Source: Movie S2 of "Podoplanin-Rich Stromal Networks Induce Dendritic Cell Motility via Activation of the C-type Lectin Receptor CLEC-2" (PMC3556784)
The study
The authors ask whether CLEC-2, a C-type lectin receptor on mouse dendritic cells (DCs), plays a part in how these cells move. Its ligand, podoplanin, is displayed by lymphatic endothelial cells and by the fibroblastic reticular cells of lymph nodes.

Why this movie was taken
It compares wild-type and CLEC-2-deficient (Clec1b−/−) DCs inside the same tissue. Bone-marrow-derived DCs of both genotypes were labelled with cell-tracker dyes (wild-type red, Clec1b−/− green; yellow is red-green overlap) and incubated for 90 min with 300 µm vibratome slices of lymph nodes from chimeric mice (wild-type bone marrow in a Ubiquitin-GFP host). Slices were washed, then imaged by confocal microscopy at 37 °C. Single panel; the methods describe projections of 30 µm z stacks. Frames are 90 s apart, for about 2 h. No scale bar or clock is visible; the GFP stroma, white in the paper's figure, is not evident in the two frames checked.

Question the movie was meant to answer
How do wild-type and Clec1b−/− DCs move within lymph node tissue, and does their movement differ?

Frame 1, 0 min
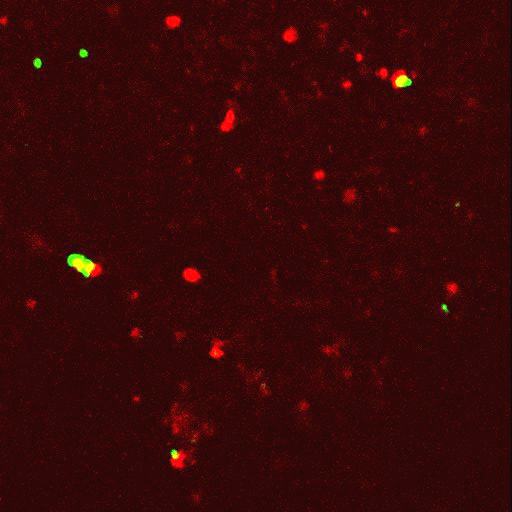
Dendritic cells (DCs) of two genotypes have settled into a living slice of lymph node, where the scaffold is built by fibroblastic reticular cells. In lymph nodes, these stromal cells wrap collagen fibres, display podoplanin and present the chemokine CCL21, so a DC carrying CCR7 can crawl along them by pushing out actin-rich protrusions and contracting its rear. CLEC-2 could let the DC read podoplanin as a cue: in other work it signals through Syk, and such signalling could shift the cell from contraction toward protrusion. Because both genotypes share one slice, a difference in crawling would point to the DC's own receptor rather than to the tissue.

At the start, most bright wild-type DCs are rounded, though one is elongated, as a polarised cell would be. The few separate Clec1b−/− bodies are small and compact, without long processes. In three places the two labels adjoin or overlap, which may be cells touching, cells stacked at different depths in the projection, or one DC carrying material from another. The many faint wild-type-dye spots may be deeper cells or fragments. The stroma is not evident, so contact with its fibres cannot be judged, and one frame cannot show who is migrating.

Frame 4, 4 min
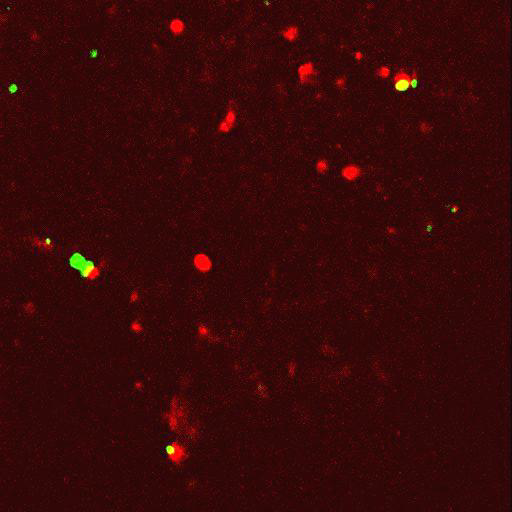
Several wild-type DCs are now crawling, though unevenly and in different directions, so slice drift cannot explain the movement. The rounded wild-type DC near the middle advances by less than its own width and lengthens slightly. The one below it goes further and trails a faint tail as its body shrinks, probably a rear that is still retracting while the cell sinks out of the imaged depth. Two others brighten, likely as they enter that depth. The elongated wild-type DC barely moves, so its shape did not predict migration.

Genotype does not yet separate the movers. The large Clec1b−/− bodies in the mixed cluster reshape in place, so they keep cortical activity without net travel. Small, compact Clec1b−/− bodies, however, shift several of their own widths. They may be crawling, or be fragments carried by unlabelled cells. In one mixed pair, a Clec1b−/− lobe separates from the overlapping body, so at least part of that contact was loose.

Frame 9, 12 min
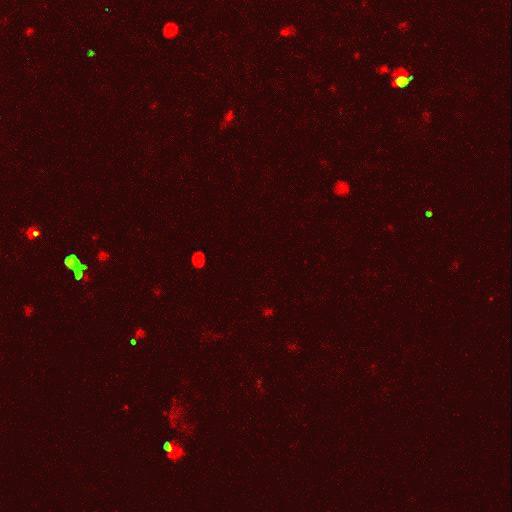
Wild-type DCs move in steps rather than steadily. The DC beside the now-faded smaller body pauses, advances around 7 min and then creeps on, ending about one body width away and rounder. The rounded wild-type DC near the middle keeps changing its long axis but barely travels, so contractility alone, without a lasting front, probably yields no progress. Another wild-type DC shrinks and vanishes by 9 min, probably leaving the imaged depth.

The large Clec1b−/− body, possibly more than one cell, stays anchored while its outline becomes branched. Losing CLEC-2 therefore does not abolish shape change, though these blunt lobes gain no ground. Its overlap with wild-type dye falls as the partner dims or separates.

Small Clec1b−/− bodies remain ambiguous: one wanders and returns near its 6 min position, and another appears beside a wild-type DC. At the left, a double-labelled spot now lies within a wild-type DC that has shifted, which favours carried or engulfed material for that spot.

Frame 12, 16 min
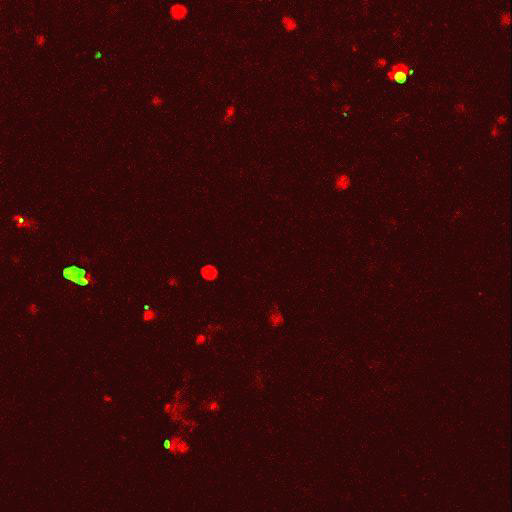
Two wild-type DCs now gain ground without a visible long front. The round one near the top moves about a body width, mostly after 14 min. The middle round cell, which had only reshaped until now, first edges back as it flattens, then rounds up and travels about a body width by 16 min. It heads away from the top cell, and against the small shift, probably slice drift, that most other cells share. Being round therefore does not mean being stalled; thin protrusions may be too dim to see.

The left wild-type DC stretches outward as its Clec1b−/−-dye spot passes from one side to the opposite, advancing end. The spot has stayed with the cell, supporting attached or engulfed material. Similarly, a small Clec1b−/− body travels with its wild-type neighbour while crossing over it, suggesting adhesion or a carried fragment rather than independent crawling.

The large Clec1b−/− body pulls in its branches and becomes compact, shifting less than its own length beside its wild-type partner. It can still contract, yet its protrusions produce little travel. Such few bodies cannot establish a genotype difference.

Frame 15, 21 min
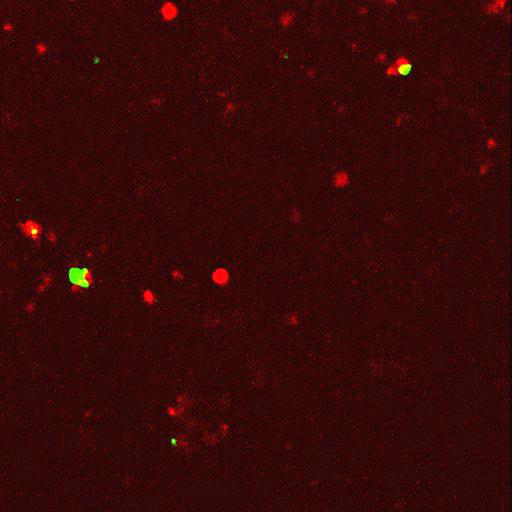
Wild-type DCs keep moving in short bursts. The middle round cell, already moving since about 14 min, gains another two-thirds of its width, mostly at 18–20 min, while the top round cell shifts less than half a width the opposite way, which argues against drift as the cause. Its course continues that of the previous burst, so a front may persist over minutes although none is visible. The DC right of the mixed cluster, the one with a small Clec1b−/− neighbour, waits, then jumps about a body width after 20 min. That neighbour first splits into two specks, crosses over it and nearly disappears, favouring fragments over a crawling cell.

The left wild-type DC withdraws its extension, rounds up and reverses inward, carrying its Clec1b−/−-dye spot along.

The large Clec1b−/− body instead forks around its wild-type partner, shifting little. Local adhesion could probably hold it there, independently of CLEC-2 loss. Several lower wild-type DCs fade together, so focus may explain their loss better than migration.

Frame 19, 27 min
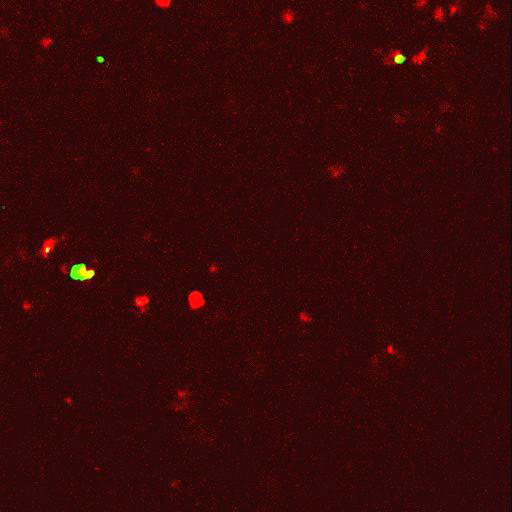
A wild-type DC shows how abruptly these cells can go from local probing to fast crawling. The middle round cell edges along until 24 min, when a small lobe appears on the side toward which it then moves. By 26 min it has jumped more than two body widths and elongated, then it rounds up and backs off about one width. Neighbours do not share this path, so it is not drift. A brief actin-driven front followed by rear contraction could produce the burst, and reversal suggests that polarity did not last.

The left wild-type DC reshapes nearly in place, then moves about a body width inward after 26 min, still carrying its Clec1b−/−-dye spot. The top round cell creeps slowly out of view.

The large Clec1b−/− body draws its fork into a compact oval but stays anchored. It remodels without travelling, yet its contact with wild-type material could hold it regardless of genotype. The speck beside the DC right of the mixed cluster reappears, shifts around that cell and vanishes again, as a loosely held fragment might.

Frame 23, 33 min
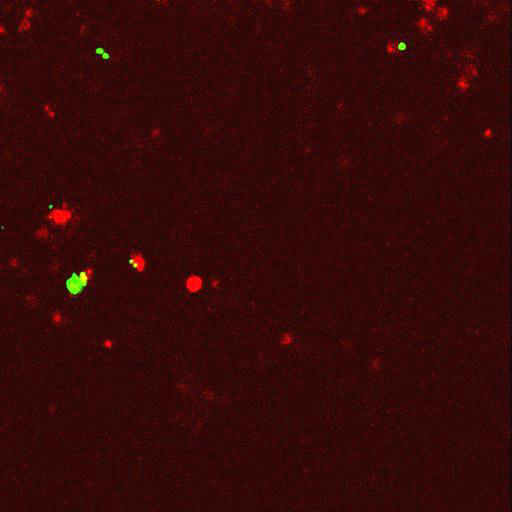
Wild-type DCs keep alternating between stretching, bursts of travel and rounding up. The left wild-type DC draws out into a dim streak by 28 min, looks broken up at 30 min, then gathers into a bright, lobed body about one and a half widths further on. A long protrusion followed by contraction of the rear fits this sequence. Its Clec1b−/−-dye spot sits at the trailing end during the stretch and ends just outside the cell, so surface attachment now seems likelier than engulfment.

The DC right of the mixed cluster sidesteps, turns back and covers more than two widths by 30 min, then slows to a stop. Two double-labelled specks lie on its flank at the end, again behaving like held fragments. The middle round cell elongates, rounds up and gains about one width.

The large Clec1b−/− body now slides about half its length away from its wild-type partner as their overlap narrows. It is therefore not rigidly anchored, though its travel remains small. A small Clec1b−/− body becomes two specks, either separating or coming into focus.

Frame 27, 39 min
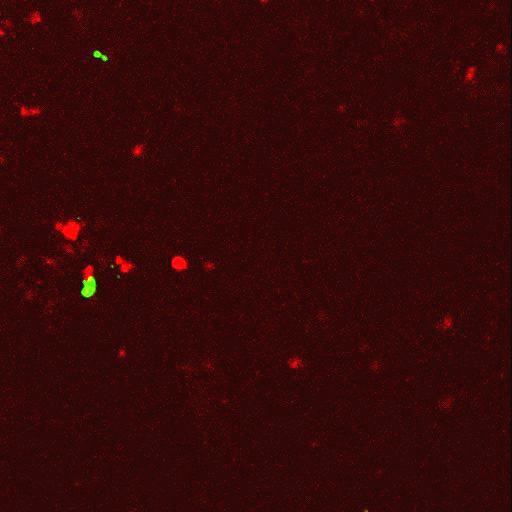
Wild-type DCs again wait, reshape and then burst. The middle round cell stays roughly in place and becomes oval by 36 min, then advances more than one and a half widths between 38 and 39 min. Just before 38 min the DC right of the mixed cluster edges outward, showing a dim extension back toward the cluster; it then reverses about one and a half widths that way and becomes two-lobed. That sequence fits a new actin-driven front replacing the old one. The left DC moves the opposite way, arguing against drift.

The left DC's Clec1b−/−-dye spot reappears at successive points around its edge, supporting surface attachment.

The large Clec1b−/− body cups its wild-type partner at 34 min, extends an arm alongside it, then compacts about half a length away. It moves back under the partner, so last interval's separation did not last. Protrusion and contraction clearly work without CLEC-2, but contact confounds its small travel. The small Clec1b−/− pair barely shifts. Another disappears by 36 min along with nearby wild-type DCs, probably through focus.

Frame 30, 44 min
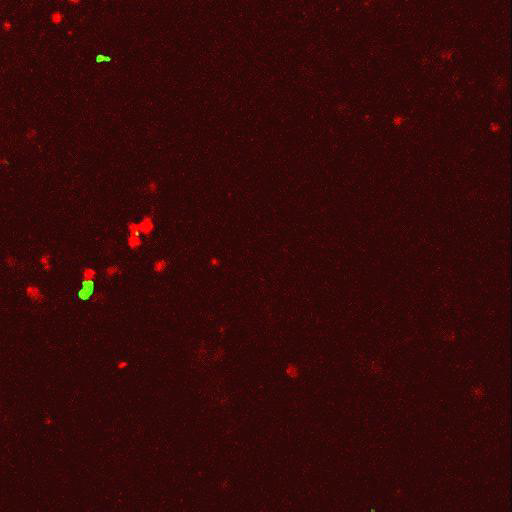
A wild-type DC makes the longest run so far while the large Clec1b−/− body stays put. The left DC rounds up by 40 min and moves about one width away from the mixed cluster, then turns sharply and passes above the cluster, covering more than three widths of path in all. Its compact shape at 40 and 42 min again suggests fast travel without a long visible front. By 44 min a three-lobed wild-type mass lies along its path.

That mass may be this DC reshaping, or this DC meeting the one right of the cluster. The latter collects its Clec1b−/−-dye specks against its side and overlaps one by 42 min. A double-labelled speck now sits inside the mass, but either DC could have brought it. The middle wild-type DC shrinks while continuing about a width toward the mixed cluster, the same way as its last burst, so its polarity may have held; it is probably partly leaving the imaged depth.

The large Clec1b−/− body only bends and compacts beside its partner. The contrast is suggestive, but that contact still confounds it.

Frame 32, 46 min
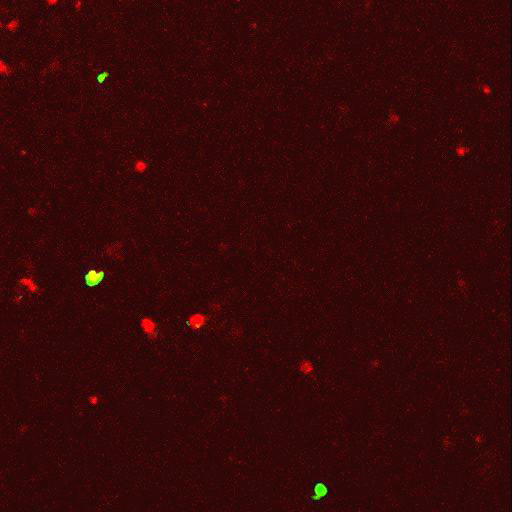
The wild-type mass proves to be a meeting of at least two DCs. By 45 min it has parted into a two-lobed body and a looser pair carrying Clec1b−/−-dye specks. A nearby wild-type DC disappears from its earlier place, so it may have joined that pair.

At 46 min almost every DC has a new position, and the displacements differ in direction. Two wild-type DCs now lie several widths below the former mass. One bears specks and is probably the same carrier, but the other's identity is uncertain. Such jumps in 90 s are implausibly fast for DCs, so a recording gap or refocusing is likely; I would not read speed from this step.

Across it, the large Clec1b−/− body shifts less than its length and cups its wild-type partner, with broad overlap. Its small counterpart moves more than its own length. A new rounded Clec1b−/− body with a short tail appears, free of bright wild-type neighbours. It could be a better test of crawling without that contact.

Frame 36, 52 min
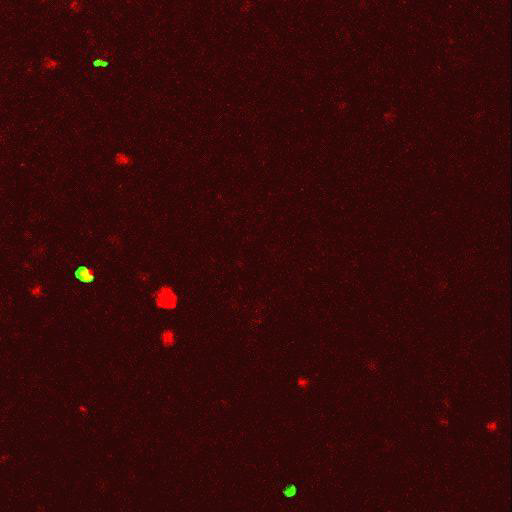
A separate Clec1b−/− DC now appears able to travel, which CLEC-2 loss therefore does not abolish. The rounded body that entered view at 46 min, free of bright wild-type neighbours, moves about two widths by 48 min and loses its tail, as a rear contraction would produce. Other cells shift less or in different directions, so drift cannot explain all of it. It then backs up slightly, rounds up and almost stops after 50 min. Its actin and myosin machinery evidently works, but one burst cannot tell whether such cells pause more often.

The wild-type carrier waits until 50 min, then moves about one and a half widths toward the mixed cluster by 51 min, with a Clec1b−/−-dye speck at its edge. Its larger outline probably reflects spreading or coming into focus. Its wild-type neighbour fades and returns, likely by changing depth.

The large Clec1b−/− body reshapes nearly in place as its wild-type partner slips in and out from under it. The small one becomes two joined lobes while travelling about its own length.

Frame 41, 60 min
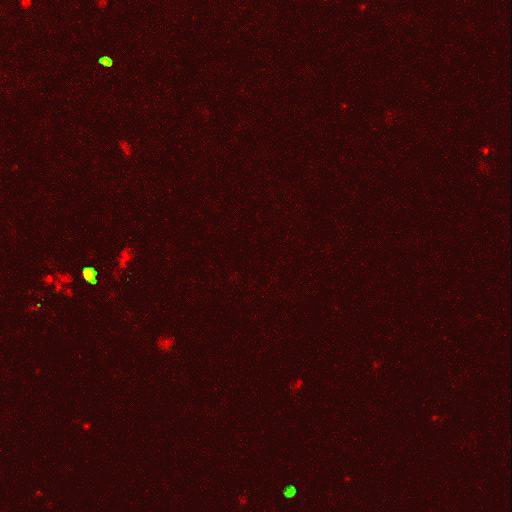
A wild-type DC makes a fast, sustained run while the contact-free Clec1b−/− DC stalls completely. The wild-type carrier shifts less than its width until 56 min, then advances about one width per frame: first away from its lower neighbour, then toward the mixed cluster. It ends smaller and elongated, as expected if a new actin-driven front persists while the rear contracts, though some of it may have left focus. Its Clec1b−/−-dye speck lags behind and separates slightly, as a rear-attached fragment would. The lower neighbour sidesteps and returns, so wild-type cells also pause.

Left of the cluster, separate wild-type bodies give way to one multilobed mass by 58 min, probably DCs meeting or one branching DC entering focus.

The isolated Clec1b−/− DC stays round and in place throughout. Contact with bright wild-type cells cannot explain this stall, but it is one cell that moved earlier. The large Clec1b−/− body reshapes around its shifting partner; the small one compacts and gains wild-type-dye overlap, travelling little.

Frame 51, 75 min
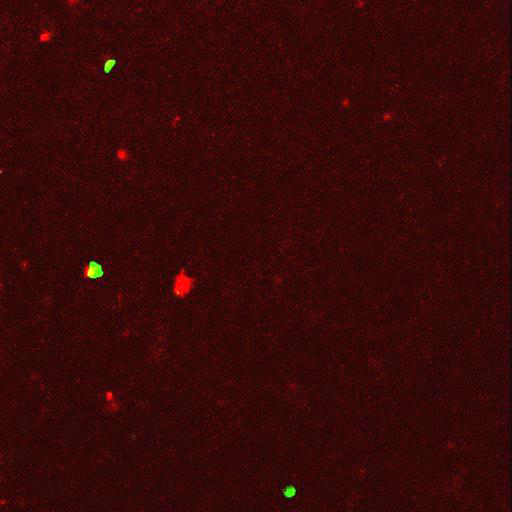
Wild-type DCs keep turning bursts into real travel, while the isolated Clec1b−/− DC stays round and fixed, now about 25 min after its last movement. Its fixed position also makes slice drift a poor explanation for its neighbours' paths. CLEC-2 loss could make it less able to restart, but a damaged or dying cell would look the same.

The wild-type carrier thins to a faint streak at 63 min, becomes a branched body farther from the cluster by 64 min, then turns and slows as it compacts by 72 min. It then spreads, steps about a width aside and comes back by 75 min, with a point and a Clec1b−/−-dye speck at its edge. It ends about three widths farther from the cluster, so only part of its path becomes net travel. Another wild-type DC makes a sideways excursion and nearly returns.

The multilobed mass breaks up, favouring several DCs over one branching cell. The large Clec1b−/− body separates almost completely from its wild-type partner at 63–64 min, then overlaps it again. Neither it nor the small Clec1b−/− body ends far from its start.

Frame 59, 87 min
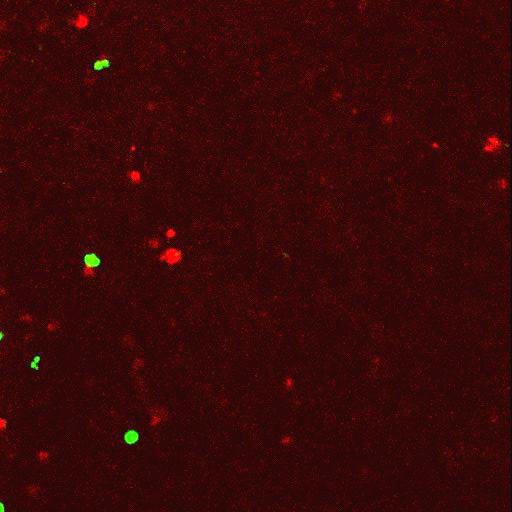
The isolated Clec1b−/− DC restarts after its long stall, so CLEC-2 loss has not locked it in place, and restarting argues against my dying-cell alternative. It moves more than one width by 80 min, backs up slightly, and at 82 min puts out a thin process to one side. Its course does not simply follow it: by 84 min the body jumps over a width across the process's direction and becomes lobed, and only then shifts about a width toward the side it had pointed to, a small lobe ahead, by 86 min. It can thus build an actin-driven front and change course, as wild-type DCs do. It is gone at 87 min, probably out of the imaged depth.

A second round Clec1b−/− DC brightens from 76 min, as if rising into focus, but hardly moves sideways. Its fixed position rules out slice drift for its neighbours.

The wild-type carrier moves outward until 81 min, then loops back toward the cluster, while smaller wild-type bodies gather beside it. The large Clec1b−/− body lengthens as its wild-type partner slides off to one side, then rounds up near its start. Both genotypes thus stall and restart; wild-type DCs still seem to travel more, but few knockout cells are visible.

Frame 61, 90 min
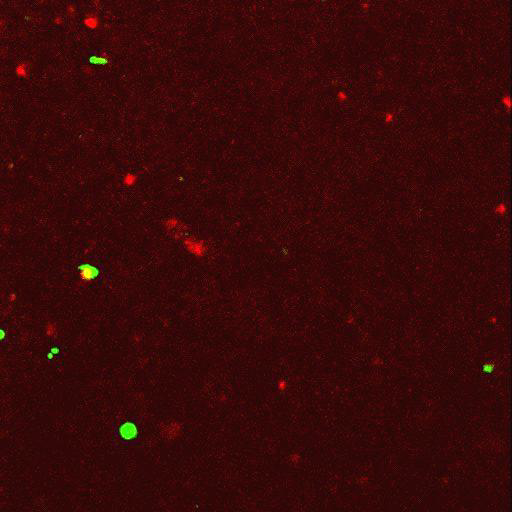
Wild-type DCs make the larger runs again, and a newly entering Clec1b−/− body moves too. At the far edge of the field, one wild-type DC, probably the same cell in each frame, covers more than one width per frame on its way out of view. A Clec1b−/−-dye speck lies behind it at 88 min, as rear-held material would. Its wild-type neighbour goes the opposite way, which rules out drift. The wild-type carrier advances about one width away from the mixed cluster while dimming into a streak. It is probably stretching and partly leaving focus, although by 90 min the streak's trailing end may be a smaller wild-type body that lay beside it.

The new Clec1b−/− body moves inward more than its own width between 88 and 90 min. It bears wild-type dye, so crawling and being carried both remain possible.

The large Clec1b−/− body slides onto its wild-type partner and cups it with a pointed arm, travelling less than its length. The second round Clec1b−/− DC enlarges, probably rising further into focus, but shifts little more than drift.

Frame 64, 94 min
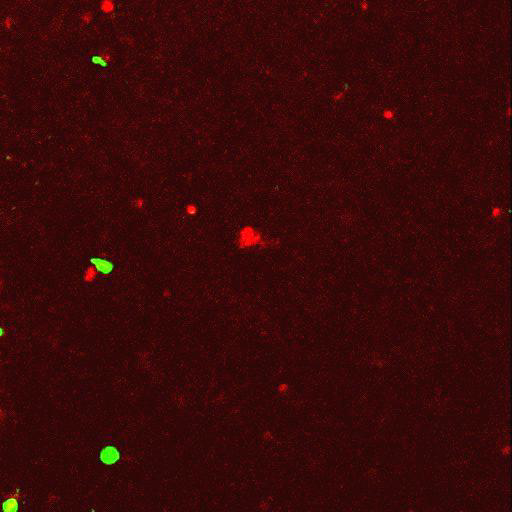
A second contact-free Clec1b−/− DC now travels. The round cell that had stayed in place since it came into focus covers over one and a half widths, fastest at 92–93 min, when it briefly becomes oval, then slows. Nearby wild-type DCs barely shift, so drift cannot carry it. Crawling with a front too thin or dim to see is likely, though being pushed by unlabelled cells is possible.

The large Clec1b−/− body uncovers its wild-type partner, which stays nearly still, and ends beside it, drawn out with a tapered end trailing. This supports a breakable contact and shows the knockout body itself moving, although less than its length.

The wild-type carrier still goes farther: by 92 min it gathers from a streak into a compact body about one and a half widths farther from the cluster, nearly pauses at 93, then jumps over a width with a dim extension ahead, as a renewed actin-driven front would produce. The two small Clec1b−/− specks fade away, probably leaving focus, so their loss says nothing about crawling.

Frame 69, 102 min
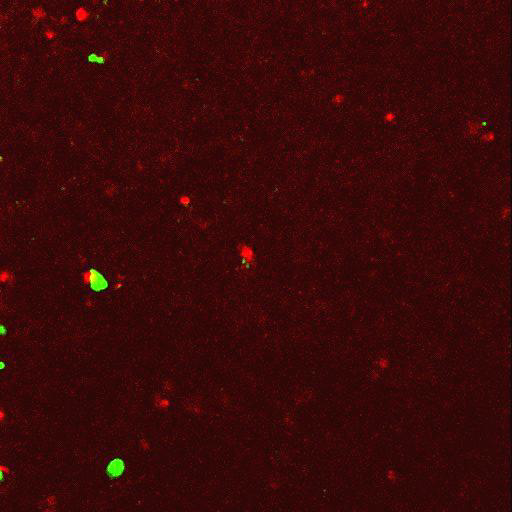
Wild-type DCs again pause, turn and burst, while both large Clec1b−/− DCs move in smaller, less directed steps. The wild-type carrier settles by 96 min and nearly stalls until 100, then shifts over half a width as it shrinks, either contracting or partly leaving focus. Clec1b−/−-dye specks now lie on its advancing side, so surface attachment fits better than strict rear retention. A small wild-type DC between the carrier and the mixed cluster creeps toward the carrier and stretches by 100 min, then appears about two widths back, probably having replaced its front.

The round Clec1b−/− DC wobbles down, sideways and back, gaining under one width; its earlier run did not persist. The large Clec1b−/− body reshapes in place, becomes compact at 99 min, then slides more than half a length and overlaps its nearly still partner again.

A mixed Clec1b−/− body slides along the edge of the field by over a width, with less wild-type-dye overlap. The edge cuts most of it off, so neither its path nor the loss of overlap can be judged well, and independent crawling remains unproven.

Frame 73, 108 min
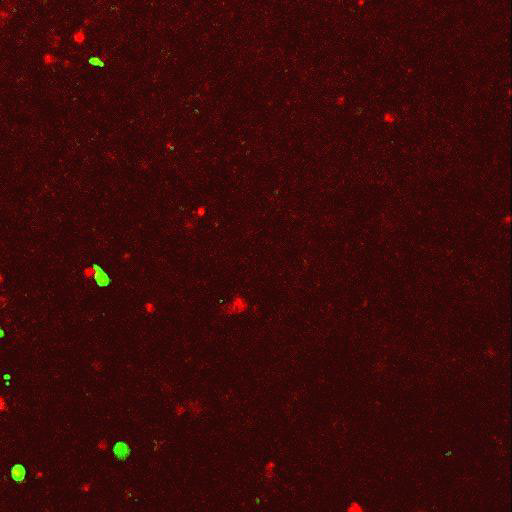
A wild-type DC makes another burst, then changes course. The wild-type carrier advances nearly one width by 104 min and over one and a half more by 105, when it is drawn out with a dim extension ahead, as an actin-driven front would look. It shrinks as it slows, then shifts sideways, reverses and spreads into lobes by 108, probably replacing its front. Its Clec1b−/−-dye specks trail at 105 and then change sides, again fitting loose surface attachment. The small wild-type DC nearer the cluster creeps about one and a half widths, then stops.

The round Clec1b−/− DC gains about one width, mostly at 104–105 min while lengthening. The small Clec1b−/− body barely shifts, so drift explains little of this. At the edge of the field, the mixed Clec1b−/− body moves inward about its width after 106 and is now seen whole. Wild-type dye still overlaps its centre, so engulfed material or a stacked cell is possible.

The large Clec1b−/− body covers its partner, then uncovers it and extends an arm, with little net travel.

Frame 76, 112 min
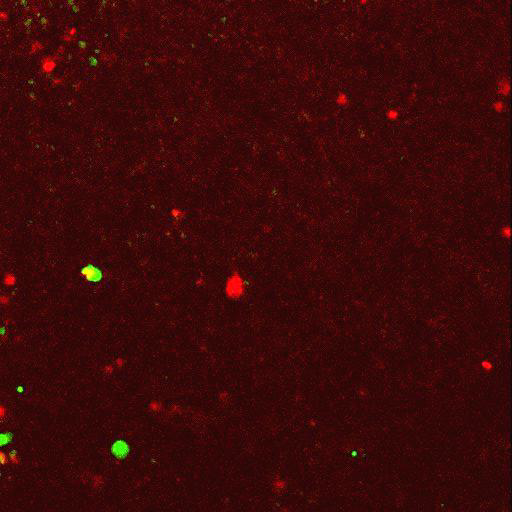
A wild-type DC rounds up, waits and then starts another burst. The wild-type carrier gathers its spread lobes into a bright oval by 110 min, hardly shifts by 111, then moves about one width with a dim point ahead and a Clec1b−/−-dye speck on its flank. Contraction followed by a fresh actin-driven front would produce this. A smaller wild-type DC nearby steps over a width by 110 min, then creeps on beside Clec1b−/− specks.

The round Clec1b−/− DC stays put, stalled again after its earlier gain, and rules out drift. The large one reshapes and covers its partner again with little travel. The mixed Clec1b−/− body heads back out of the field by 111 min, tapered behind, as a retracting rear would be. At 112 min a Clec1b−/− body without wild-type dye lies farther along the edge. It lacks the overlap that marked the mixed body, so it is more likely a different cell; double-labelled material remains where the mixed body left.

The small Clec1b−/− body near the top dims in place among newly visible specks. It may be fragmenting or leaving focus, so its immobility is weak evidence about CLEC-2.

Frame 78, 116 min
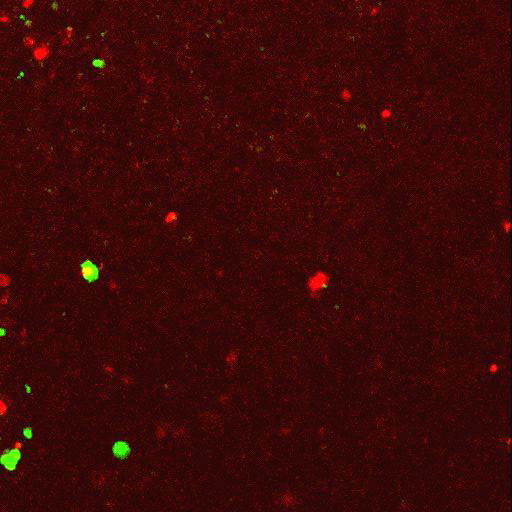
The wild-type carrier turns its new burst into one of its fastest runs, while the round Clec1b−/− DC stays stalled. The carrier turns away from the side where its dim point lay at 112 min, so that protrusion did not set the course. It covers over one width by 114 min and more than two by 116, directly away from the mixed cluster. It stays compact with a dim lobe trailing, consistent with a contracting rear and a front too thin to see. A Clec1b−/−-dye speck rides on its forward flank. The fixed round DC rules out drift.

The large Clec1b−/− body uncovers its partner and puts out an arm at 114 min, then compacts over it again with little travel. At the left edge, Clec1b−/− bodies move inward and one becomes multilobed, perhaps cells meeting; which body is which is uncertain.

The small Clec1b−/− body near the top brightens again in nearly the same place, so its earlier dimming was probably focus rather than fragmentation.

